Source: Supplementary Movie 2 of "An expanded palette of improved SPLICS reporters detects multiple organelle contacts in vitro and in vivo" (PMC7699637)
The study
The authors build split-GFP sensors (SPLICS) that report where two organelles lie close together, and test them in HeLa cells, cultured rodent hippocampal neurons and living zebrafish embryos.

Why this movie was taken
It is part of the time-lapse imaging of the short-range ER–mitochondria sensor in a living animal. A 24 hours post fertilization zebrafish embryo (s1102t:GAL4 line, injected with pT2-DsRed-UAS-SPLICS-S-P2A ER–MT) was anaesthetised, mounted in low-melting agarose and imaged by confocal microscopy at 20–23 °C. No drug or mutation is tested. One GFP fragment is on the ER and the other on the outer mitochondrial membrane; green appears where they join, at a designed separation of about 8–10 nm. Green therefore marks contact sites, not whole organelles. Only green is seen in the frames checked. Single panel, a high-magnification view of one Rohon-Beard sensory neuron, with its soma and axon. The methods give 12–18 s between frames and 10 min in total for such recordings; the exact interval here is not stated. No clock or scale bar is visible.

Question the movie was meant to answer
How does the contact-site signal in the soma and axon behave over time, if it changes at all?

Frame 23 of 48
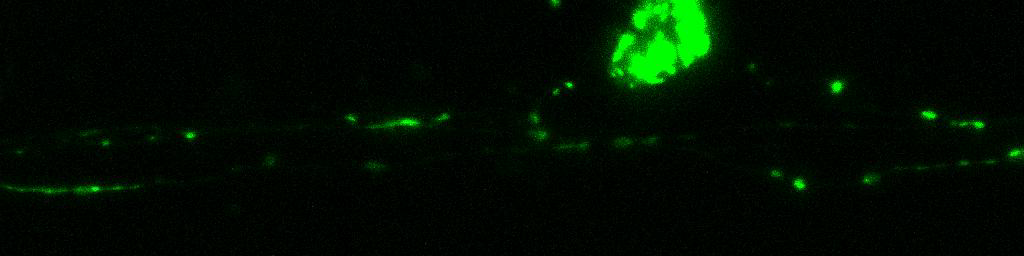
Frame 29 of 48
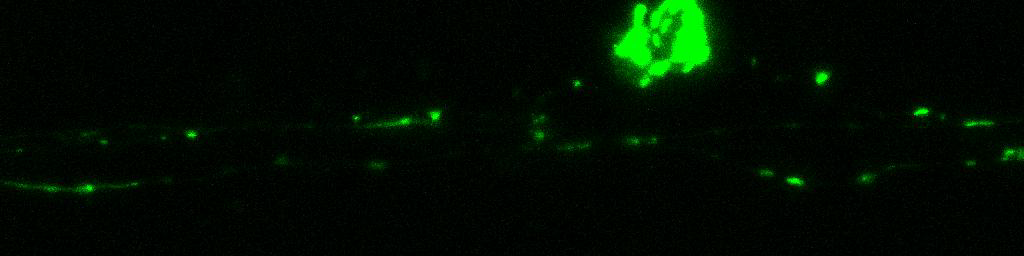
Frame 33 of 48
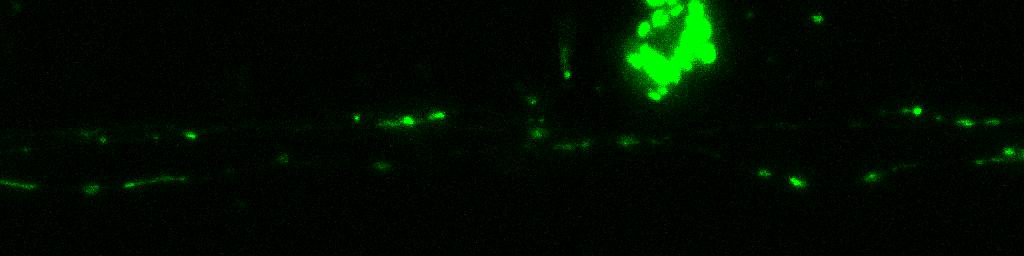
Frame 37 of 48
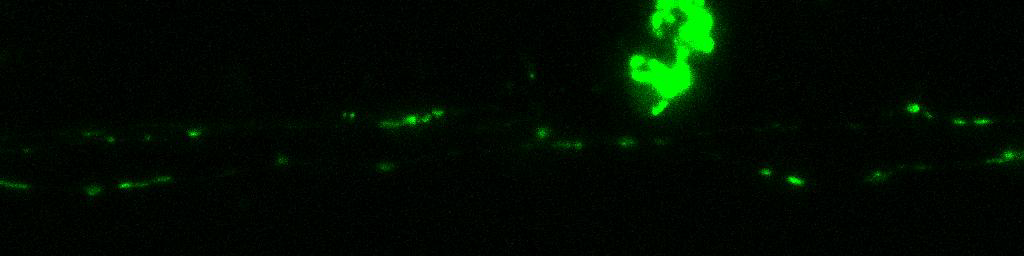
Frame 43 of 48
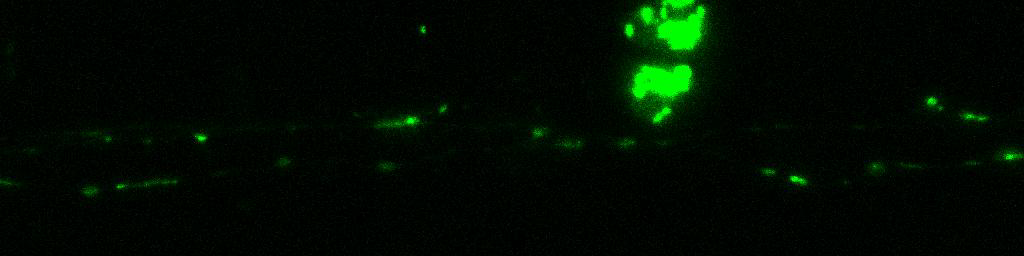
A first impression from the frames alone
Contacts on both sides of the soma leave dorsally in the same few frames, while the soma opens. Between about frames 30 and 34, the large right contact and the small contact beside the soma climb in parallel. In the same window the small left contact gains a dorsal trail and disappears, and the bend loses a lifted contact. The soma's centre opens and its ventral part pushes downward over the same frames. Independent motor runs would not be expected to cluster like this on both sides of a cell. The lower process stays put, so field drift does not explain it. A shared mechanical event is my inference: a change in soma shape, neurites peeling or retracting, or a neighbouring or phagocytic cell pulling. With so few events, coincidence remains possible.

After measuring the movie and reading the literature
Sensor spots rise off a reshaping neuron
In one sensory neuron of one live fish embryo, bright organelle-contact spots leave the processes beside the cell body one after another, always upwards, and both processes lose most of their dim green signal while the cell body changes shape; the departures are not a statistically convincing burst, and cell damage or ordinary transport into side branches could explain them.

The movie shows one Rohon-Beard neuron. Two short processes join its soma to longitudinal axons, and green marks ER-mitochondria contacts. The first reader saw contacts on both sides leave dorsally around frames 30-34 while the soma opened, and suspected one mechanical event.

What would decide the mechanism cannot be tested here: there is no membrane channel, no unprojected z-stack, no phagocyte or death marker, and only one cell.

The departures are real. Three of three spots on the right process rise within frames 29-35; two keep a horizontal gap of 68-74 px, though their vertical steps differ. The left small contact trails upward in frame 33 and is gone in frame 34. The lower process stays still. The soma lost its left taper by frames 14-17, and its lower edge descends by 37 rows between frames 31 and 41.

The synchrony fails. Twelve hand-called departures run from frame 17 to 45, and the densest five frames hold five, as chance often gives (P 0.14 or more). My own idea of a wave spreading from the soma also weakens: it rests on far-left events, and the eight events near the soma show no trend (rho 0.10). All 12 departures from axons go dorsally, but a diffuse object at the left edge moves ventrally, early and again late, so the field as a whole does not move one way.

With spots masked, both proximal processes lose most of their dim signal: right 8.3 to 0.7, left 6.6 to 1.4, while two control axons keep 6.7 of 8.5 and 4.7 of 3.7. The right one had already halved before its spots left. I therefore read this as gradual loss or detachment of the proximal processes in a stressed or reshaping cell (about 42%), with remains moving dorsally. The loss of green is seen; loss of the process is inferred. Transport in unseen dorsal branches is nearly as likely (37%): columns are reused, off-axis objects move both ways, and Fig. 7b shows fine dorsal processes. Against it, an RB neuron normally has one peripheral axon, and transport alone would not fade both shafts. A carrying cell is possible and unlabelled.

Movie 1 shows no such departure in four somata; Movie 2 shrunk to its scale still gives the bright ones, so only faint events could be missed. Movies 3 and 4 are its insets. Paper, Fig. 7 and supplements do not mention the event. The nearest paper describes damaged spinal neurons that shrink, bleb and are cleared. What remains is one unexplained example and a caution about using this cell as a healthy baseline.

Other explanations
(a) Transport in pre-existing branches running dorsally, perhaps of several cells, with soma change unrelated; about 37% (raised from 30%). For: discrete columns, some reused (x about 425 in frames 39-44 and 45-48); ventral-moving objects in one left-edge column, which would suit two-way traffic; DsRed in Fig. 7b shows fine processes dorsal to the axons; about 0.2 um/s if a pixel is 0.12 um (guessed from soma size) and a frame 12.5 s. Against: no clear dim shaft along the dorsal paths beforehand (a thin branch could be invisible); one peripheral axon per RB neuron; does not by itself explain both dim shafts fading.
(b) Neighbouring migratory or phagocytic cells carrying material; about 13%. For: mobile diffuse objects exist at the left edge, common direction across axons. Against: no labelled cell, none seen at the departures.
(c) Local tilt, focus change or other imaging effect; about 5%. Against: control axons and lower process stable; local tilt not excluded.
(d) One synchronous pull on both sides at frames 29-35 (the first reader's event); about 3%. Against: clustering not significant, departures from frame 17, unequal steps, shaft fading already under way, soma moving ventrally as spots rise. For: 3 of 3 right spots and the left small contact do leave within frames 29-34.

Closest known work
Nearest, opened in passages: PMC4553390. UV-damaged zebrafish spinal neurons show soma shrinkage, blebbing spreading from soma along the axon, and microglia moving debris away. Same: soma change with signal loss in processes and material leaving. Different: deliberate ablation, labelled phagocytes, no contact sensor; here no cause is shown and no wave near the soma. Also opened in passages: PMC3780720, axotomised lateral-line axons fragment and are cleared, over hours; PMC3121664, RB neurons have one peripheral axon from the soma or near it, and supernumerary neurites retract; PMC12114523, travelling pearls in RB peripheral axons within minutes, and beading before degeneration; PMC5988678, same sensor in RB soma and axons, counts only. Not opened (listing only): PMC7896009, PMC6579510, mitochondrial transport. Left as new: only that this contact sensor's spots move tens of pixels off the axons dorsally while staying green, in 1 cell.

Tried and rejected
Field drift: rejected. Special burst at frames 29-35: not significant. Outward wave from the soma: present only when far-left events are included, withdrawn. Rigid lifting of the right pair: constant x gap but unequal steps, only loosely supported. Pre-existing shaft along the dorsal paths: none clear, weak test. Shaft left in place after departures: right not found above empty-path level, left a small residue. Strictly dorsal motion for the whole field: false, left-edge objects move ventrally. Detector blindness in Movie 1: positive control passes for bright departures only.

